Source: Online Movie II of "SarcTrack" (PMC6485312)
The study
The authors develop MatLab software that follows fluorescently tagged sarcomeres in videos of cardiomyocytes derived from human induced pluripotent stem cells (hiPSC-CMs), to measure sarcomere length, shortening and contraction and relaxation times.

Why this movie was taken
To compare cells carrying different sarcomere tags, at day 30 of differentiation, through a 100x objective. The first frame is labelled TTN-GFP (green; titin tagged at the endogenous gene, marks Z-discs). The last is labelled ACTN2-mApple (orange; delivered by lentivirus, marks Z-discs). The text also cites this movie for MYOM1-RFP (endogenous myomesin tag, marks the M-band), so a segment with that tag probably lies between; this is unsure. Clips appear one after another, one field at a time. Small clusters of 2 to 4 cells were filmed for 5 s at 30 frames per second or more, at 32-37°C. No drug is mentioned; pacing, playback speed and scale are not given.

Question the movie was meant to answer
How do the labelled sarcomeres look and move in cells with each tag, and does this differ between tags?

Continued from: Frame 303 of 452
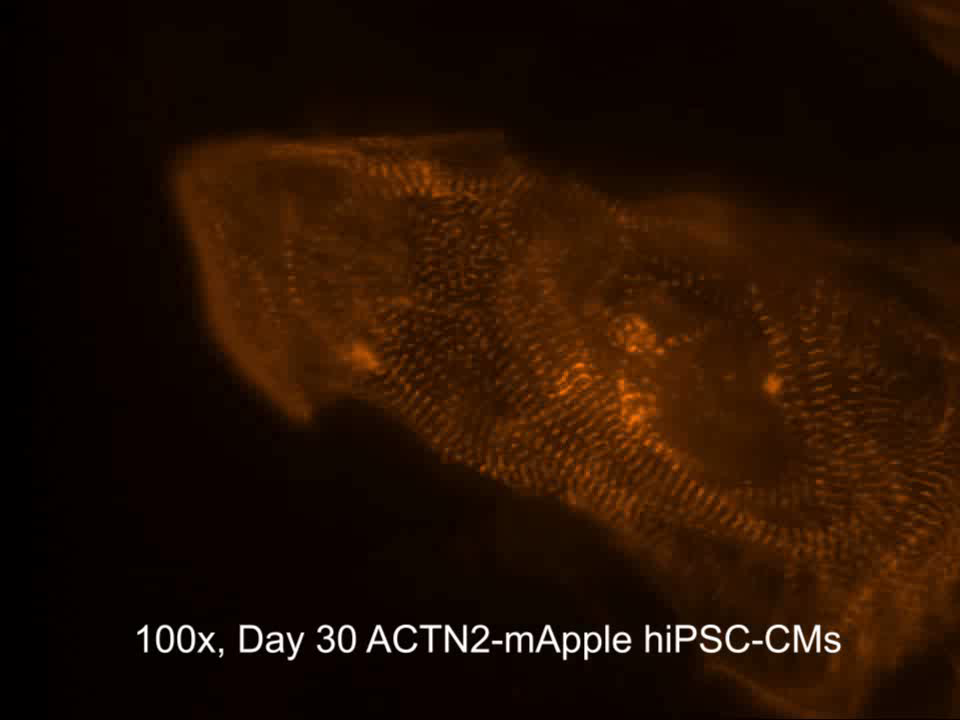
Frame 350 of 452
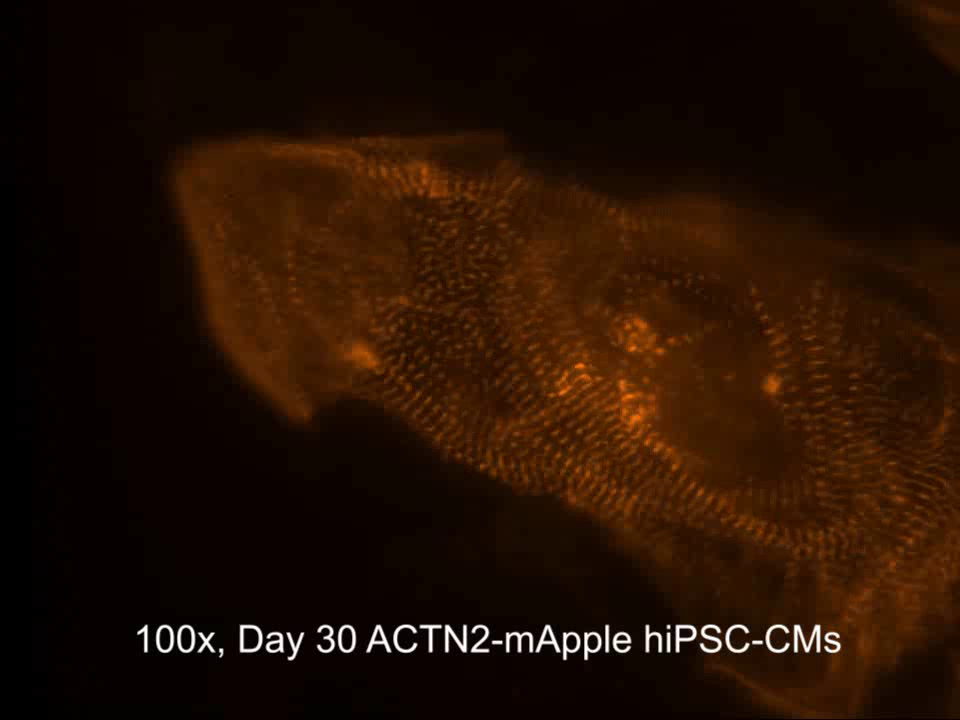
These cardiomyocytes rest, contract and have nearly relaxed again, a small but complete beat. The ACTN2-mApple Z-discs hold still through frame 314. From frame 315 they draw together, reaching about 3% below resting spacing on average and 6% in the most active patches at about frames 327-336. Spacing is then restored by about frame 348. A calcium rise followed by its removal is the likely cause, although the label reports only position.

The cell moves less than it shortens internally. The lower margin is pulled inward by almost half a sarcomere length, and the sarcomeres beyond the nucleus shift toward it by about a quarter. The clumps move a little, passively. The blunt free end barely moves, so it is probably firmly attached, stiff, or poor in myofibrils able to pull on it. It also remains mostly diffuse while still, which rules out motion blur as the reason its stripes are missing.

The patch of Z-discs between the free end and the nucleus is first pulled toward the nucleus. It then swings slightly past its resting place toward the free end around frame 345, before settling back. Regions of this cell therefore also relax out of step. The beat shows that cells carrying the added alpha-actinin can contract and relax.

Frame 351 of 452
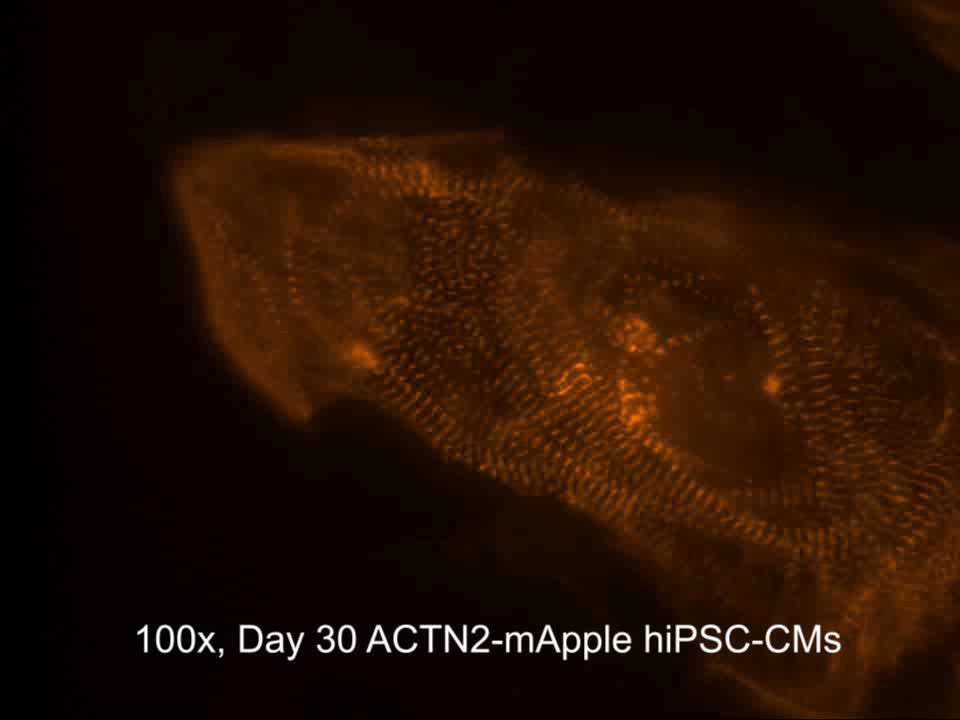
The cells are at the end of relaxation, and this single step of about 33 ms at 30 frames per second continues the return without adding a new event. Sarcomeres beyond the nucleus move slightly farther back to their resting positions, the lower margin eases outward, and the patch between the free end and the nucleus drifts back from its overshoot. The movements point toward the resting layout, so these ACTN2-mApple Z-discs are not starting another contraction. A compression refresh, which here recurs every 12 frames, exaggerates the texture change.

Z-disc spacing is already at its resting value, yet the lower margin is still about a third of its peak displacement inward. Sarcomere length thus recovers before cell shape does, as would be expected if the margin is restored by slower, viscous passive elements after most crossbridges have detached.

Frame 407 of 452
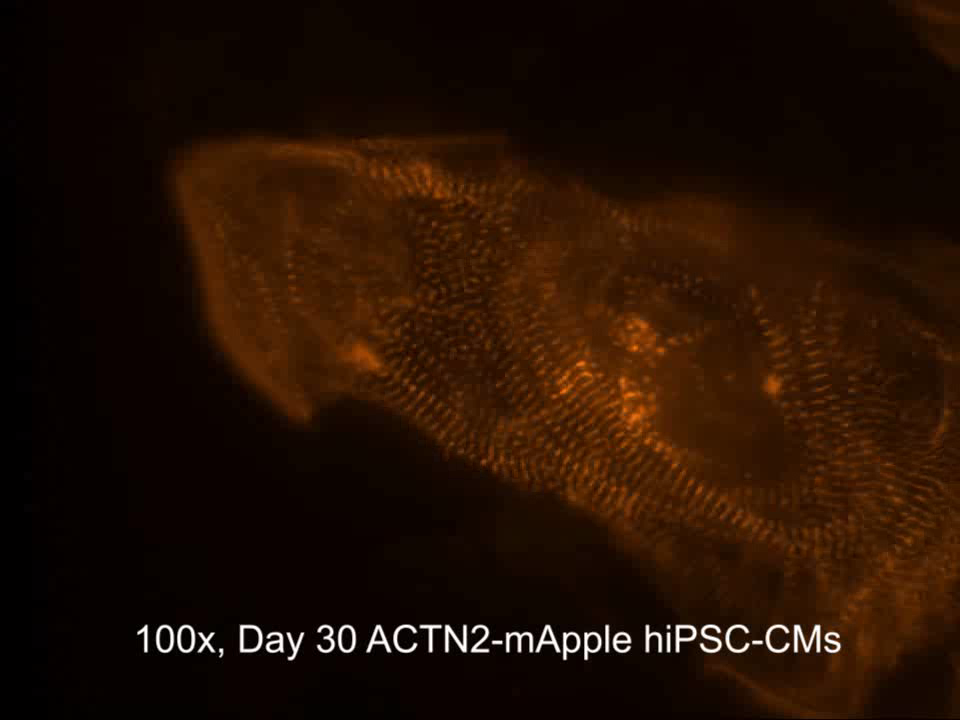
These cardiomyocytes finish relaxing, rest, and then start a second contraction. The last movements die away by about frame 360, and the ACTN2-mApple Z-discs, nuclear-side clumps and margins then hold their places through frame 398, a rest of nearly 40 frames, about 1.3 s at 30 frames per second. From frame 399 the Z-discs draw together again. By frame 407 spacing has fallen about 2% on average, the lower margin is moving inward, sarcomeres beyond the nucleus shift toward it, and the patch between the free end and the nucleus is pulled the same way as before. The free end again stays nearly still. A new calcium rise that switches on crossbridges is the likely cause.

The same regions move in the same directions as in the first beat, so the pattern reflects how this cell is built and anchored. Onsets at frames 315 and 399 are 84 frames apart, about 2.8 s, close to the titin-GFP cluster's last interval and shorter than the myomesin-RFP cells' 3.5 s. The lentiviral tag therefore does not coincide with unusually slow beating here, although one field cannot establish its effect.

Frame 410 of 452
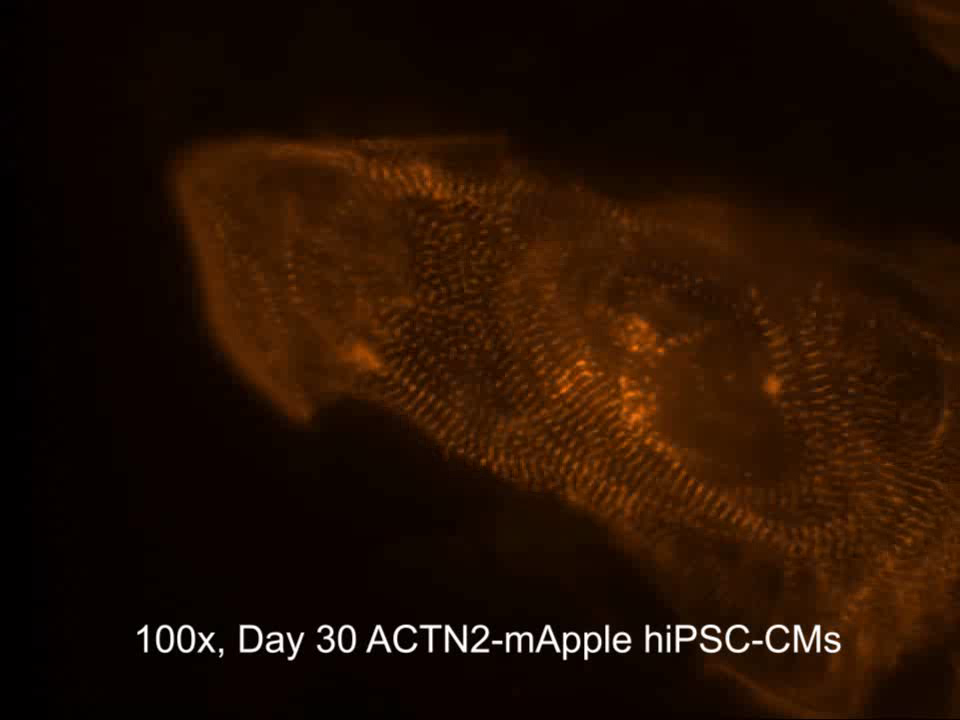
The second contraction continues toward its peak. Over these three frames, about 0.1 s at 30 frames per second, the lower margin is drawn slightly farther inward, the nuclear-side clumps and the sarcomeres beyond the nucleus shift a little more, and the ACTN2-mApple Z-discs between the free end and the nucleus keep moving toward the nucleus. The steps are small because shortening is slowing as it nears its maximum.

Crossbridges are probably still adding force, but it is increasingly balanced by the cell's attachments and by the elastic elements being compressed or stretched. The almost motionless free end suggests that one end of this mechanical chain is held fast, so sarcomeres shorten mainly by drawing in the freer lower margin and moving neighbouring regions.

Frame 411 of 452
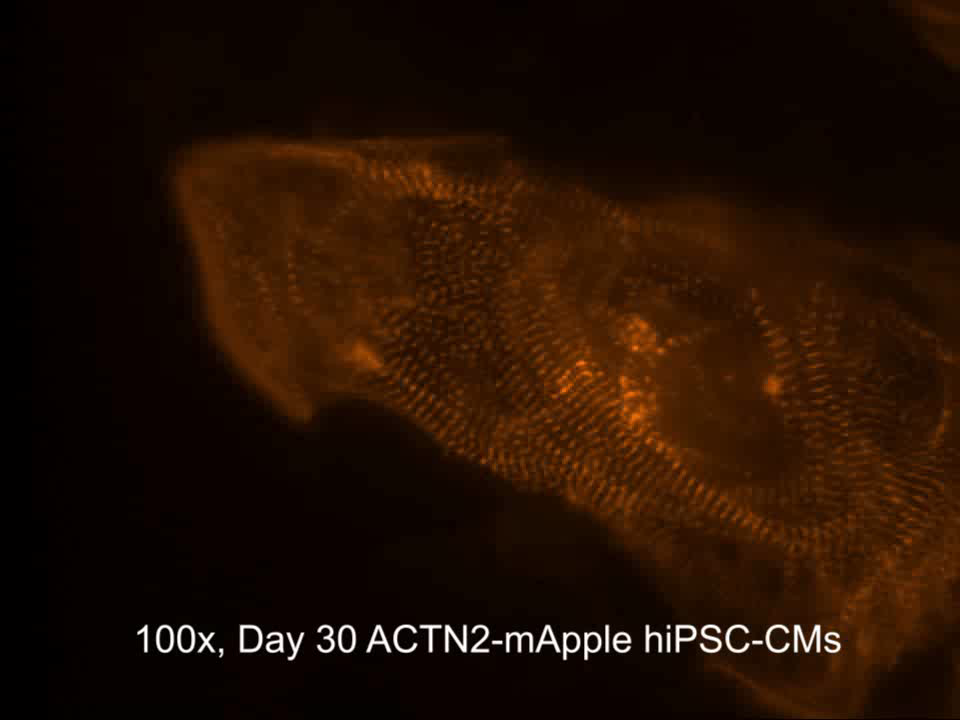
The cells reach about their greatest shortening. In this step the lower margin, the nuclear-side clumps and the sarcomeres beyond the nucleus all move a little farther in the direction of the contraction, and the ACTN2-mApple Z-discs are at their closest, about 2.6% below resting spacing on average. The movement is shared and directed, as crossbridge pulling requires. Its suddenness is not biological, because a periodic compression refresh releases small movements withheld in preceding frames.

The shortening is nearly equal to that of the first beat, about 3%, and the lower margin again moves inward by almost half a sarcomere length. Repeating the same size twice suggests that each beat activates a similar share of crossbridges and meets the same mechanical resistance.

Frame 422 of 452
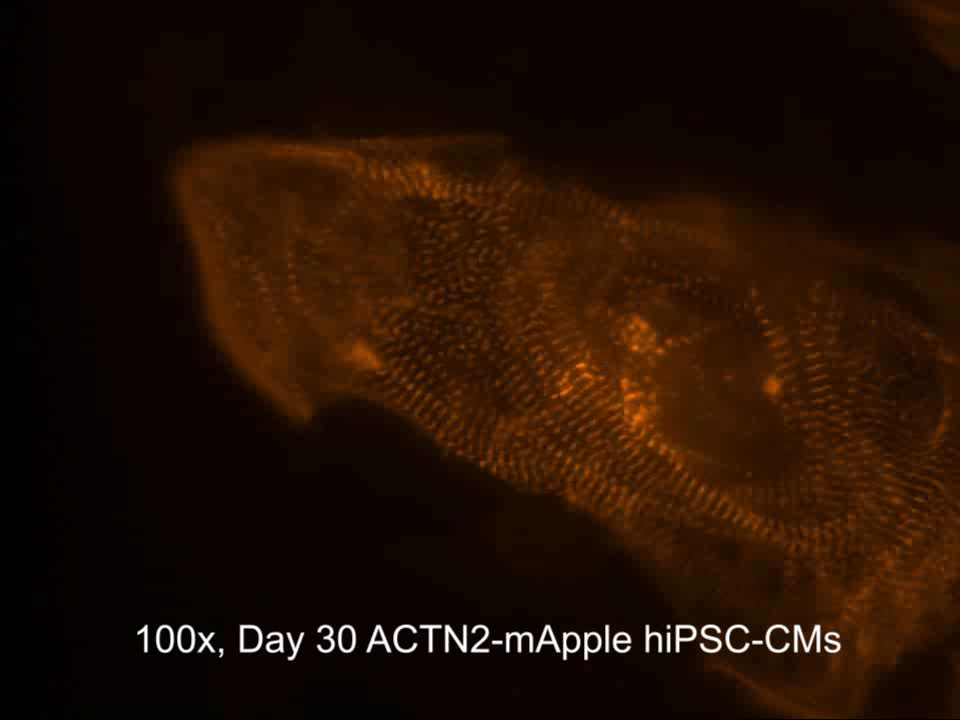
The cells hold their shortening and then begin to relax. The ACTN2-mApple Z-discs stay closest until about frame 417. By frame 422 the nuclear-side clumps have moved back, and the patch between the free end and the nucleus has given up most of its displacement toward the nucleus. The lower margin has only begun to ease outward, and the sarcomeres beyond the nucleus are still held near their peak positions.

Relaxation is therefore uneven: the patch beside the free end yields first while regions farther along still pull or are slower to recoil. Falling calcium and crossbridge detachment probably drive it, with local differences in calcium removal, crossbridge number or stiffness setting the order. The finer texture in the patch goes with this change of position and is not a new contraction.

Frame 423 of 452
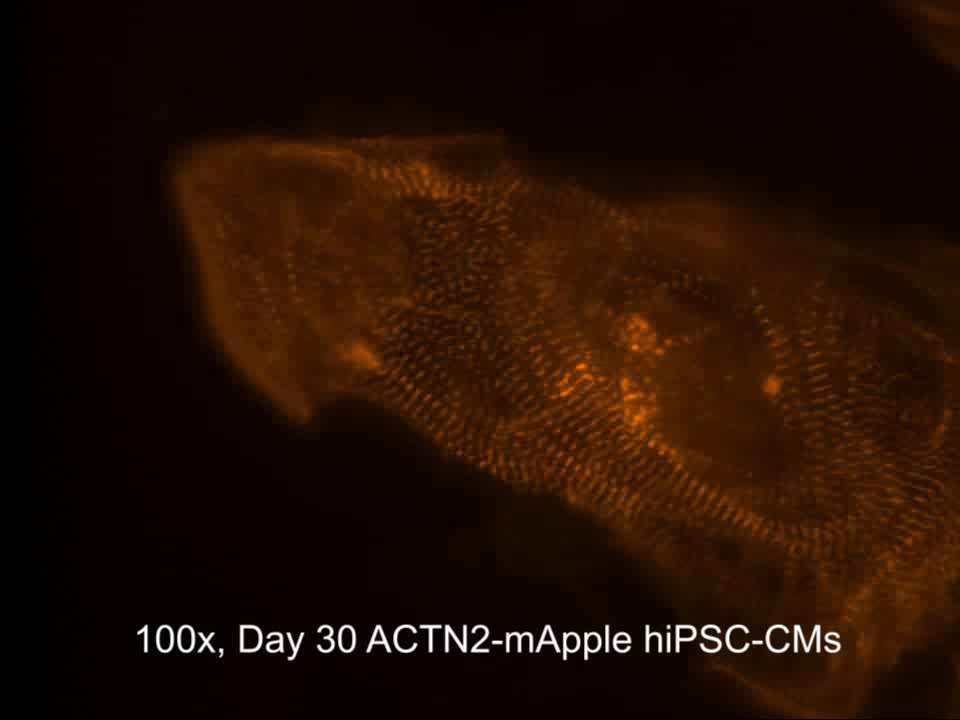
Relaxation continues. In this step of about 33 ms at 30 frames per second, the lower margin and the sarcomeres beyond the nucleus move slightly back toward rest. The ACTN2-mApple Z-discs between the free end and the nucleus pass their resting place and move a little toward the free end. A compression refresh falls on this frame and makes the step look more abrupt than the cell's own movement.

The overshoot repeats what happened in the first relaxation. It probably arises because this patch and its neighbours lose force at different times, so the balance between them briefly tips the other way before all settle. Which side still bears active force cannot be told from Z-disc position alone.

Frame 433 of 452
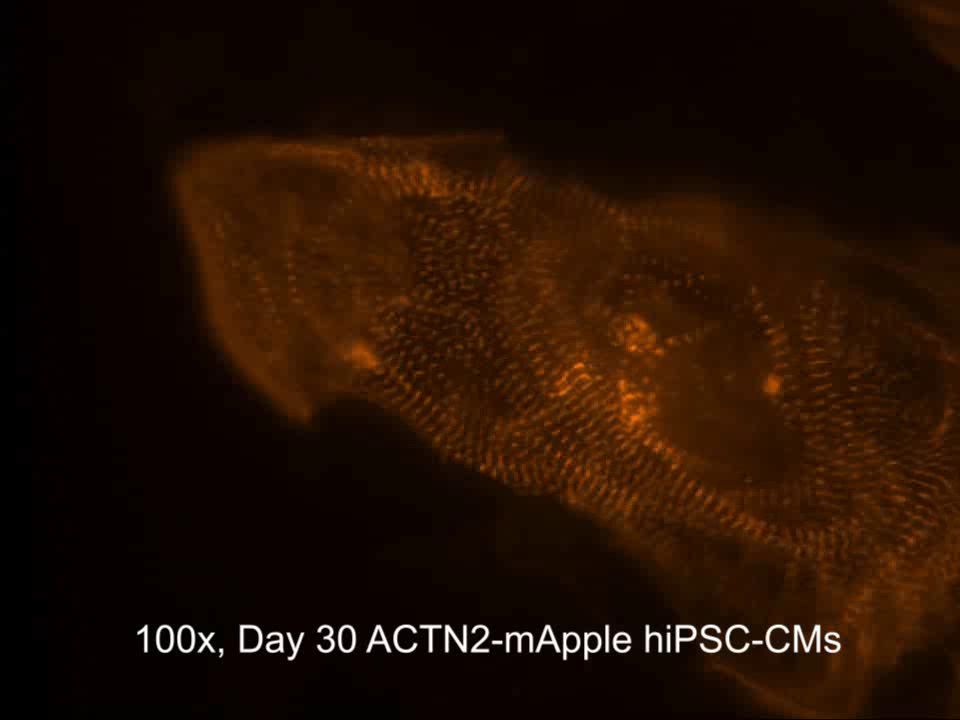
The cells complete most of their relaxation. Over these ten frames, about 0.3 s at 30 frames per second, ACTN2-mApple Z-disc spacing rises from about 2% below rest to its resting value or slightly above. The sarcomeres beyond the nucleus return most of the way to their starting positions, and the lower margin moves outward. The patch between the free end and the nucleus is farthest toward the free end at about frame 428 and then starts back.

Crossbridges are probably detaching as calcium is cleared, and titin and the stretched attachments push and pull the sarcomeres apart again. Some patches are briefly about 4% longer than at rest around frame 432, most simply because they relax while neighbours still hold force. Similar late overextension of individual sarcomeres is known in other hiPSC-CMs (PMC13574337). The wavier rows reflect this uneven re-lengthening of differently oriented myofibrils rather than a sustained contraction.

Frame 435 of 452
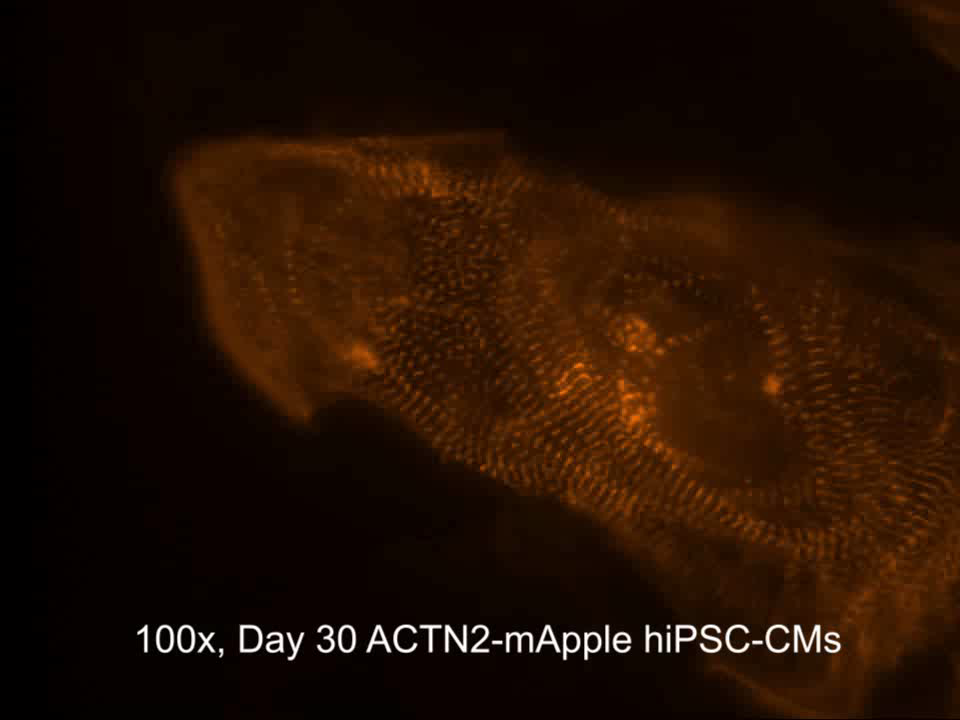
The cells are finishing relaxation. Over these two frames, about 67 ms at 30 frames per second, the sarcomeres beyond the nucleus come to within a small fraction of a sarcomere length of their resting positions. The lower margin eases a little farther outward, and the patch between the nuclear-side clumps and the free end settles back from its overshoot. ACTN2-mApple Z-disc spacing is already near its resting value.

The change in the wavy rows toward the lower margin fits neighbouring myofibrils sliding back into register as their forces even out, although a compression refresh on this frame adds to it. Few crossbridges are probably still attached, and the remaining movement is mainly passive recoil.

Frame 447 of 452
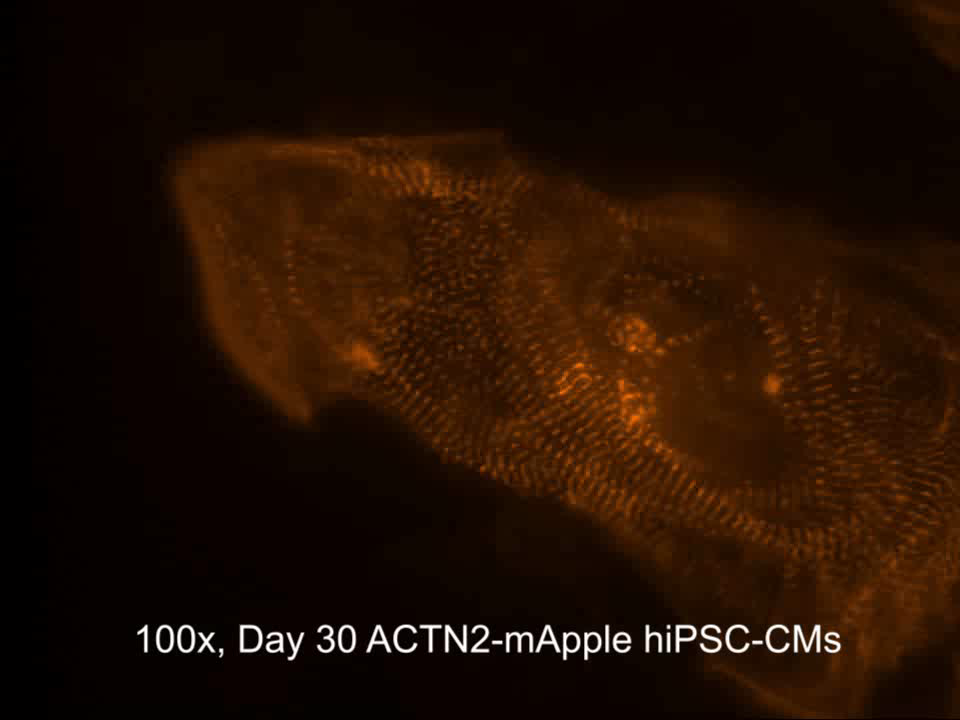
The cells have relaxed and are at rest again. Only small settling movements continue until about frame 440. After that the ACTN2-mApple Z-discs, nuclear-side clumps, blunt free end and lower margin hold their places, with spacing back at its value before the beat.

The second contraction, from its onset at frame 399, has thus run its full course in about 40 frames, roughly 1.3 s at 30 frames per second, much like the first. Two complete cycles with matching size, direction and timing make a focus shift an unlikely explanation, because focus would not draw margins and interior sarcomeres in opposite directions toward the nucleus twice. Calcium is probably low again, with passive elasticity setting sarcomere length. These cells move less than those in the other two clips, perhaps because of firm adhesion, weaker force or fewer well-ordered myofibrils; the clip cannot show whether the added alpha-actinin contributes.

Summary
In these cardiomyocytes, myosin crossbridges presumably shorten sarcomeres after each calcium rise, and titin and cell attachments restore length; the tags report only position and spacing. Times assume 30 frames per second.

The titin-GFP cluster (0-5 s) was already contracting at the start and relaxed by about 1.3 s. It contracted again from 1.8 s to about 3.5 s, then began a third beat at 4.6 s that was cut off. Its intervals were uneven, about 1.9 s and then 2.8 s. The myomesin-RFP cells (5-10 s) rested, contracted from 6.4 to about 8 s and started again at 9.9 s, an interval of 3.5 s. The ACTN2-mApple cells (10-15 s) completed two small beats, starting at 10.5 and 13.3 s, each lasting about 1.3 s. Striations survived loading in all three.

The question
The movie answers this partly. All three tags show periodic sarcomeres: titin-GFP gives crisp Z-discs (frame 1), myomesin-RFP gives lower-contrast M-bands (frame 152), and ACTN2-mApple gives ordered Z-discs beside a diffuse free end and bright clumps (frame 303).

All three also follow full cycles of shortening and re-lengthening. Stripe spacing falls by about 4% on average with titin-GFP (frames 13-28, 66-90), 2% with myomesin-RFP (199-220) and 3% with ACTN2-mApple (327-336, 411-420), and by about 6-8% in the most active patches of each. Whole regions move most in the titin-GFP cluster, by more than one sarcomere length in places, and least in the ACTN2-mApple cells. With one field per tag, unknown pacing and temperatures anywhere from 32 to 37°C, these differences cannot be attributed to the tags. Measured sarcomere lengths from many cells would be needed.

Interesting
1. Regions start almost together but relax out of step. In the titin-GFP cluster, the middle region and central ring re-lengthen while the large cell still pulls, and the ring is briefly stretched beyond rest (frames 26-31, repeated near 90-99). The far end in the myomesin-RFP clip and the patch beside the free end in the ACTN2-mApple clip also reverse early. Local calcium removal, crossbridge kinetics or stiffness could differ. I am confident of the order, not its cause. Imaging calcium and Z-disc spacing together would separate these.

2. Stronger regions pull their neighbours: the titin-GFP cluster draws the bridge-side cell's edge toward it and spreads its stripes, and the thin myomesin-RFP region moves and recovers with its neighbours (frames 192-240). Repeated stretch might affect how myofibrils mature. I am fairly sure of the pulling; any effect on maturation is a guess. Traction-force imaging or laser-cutting the bridge would test it.

3. Bright clumps sit beside ovals, probably nuclei, in myomesin-RFP and ACTN2-mApple cells, and in both move with the beat like passive cargo. They could be lysosomal tagged protein or aggregates; ACTN2 clumps could also be overlapping Z-discs. Their presence is clear, their identity uncertain. LAMP1 and aggregate staining, with antibody staining of untagged cells, would help.

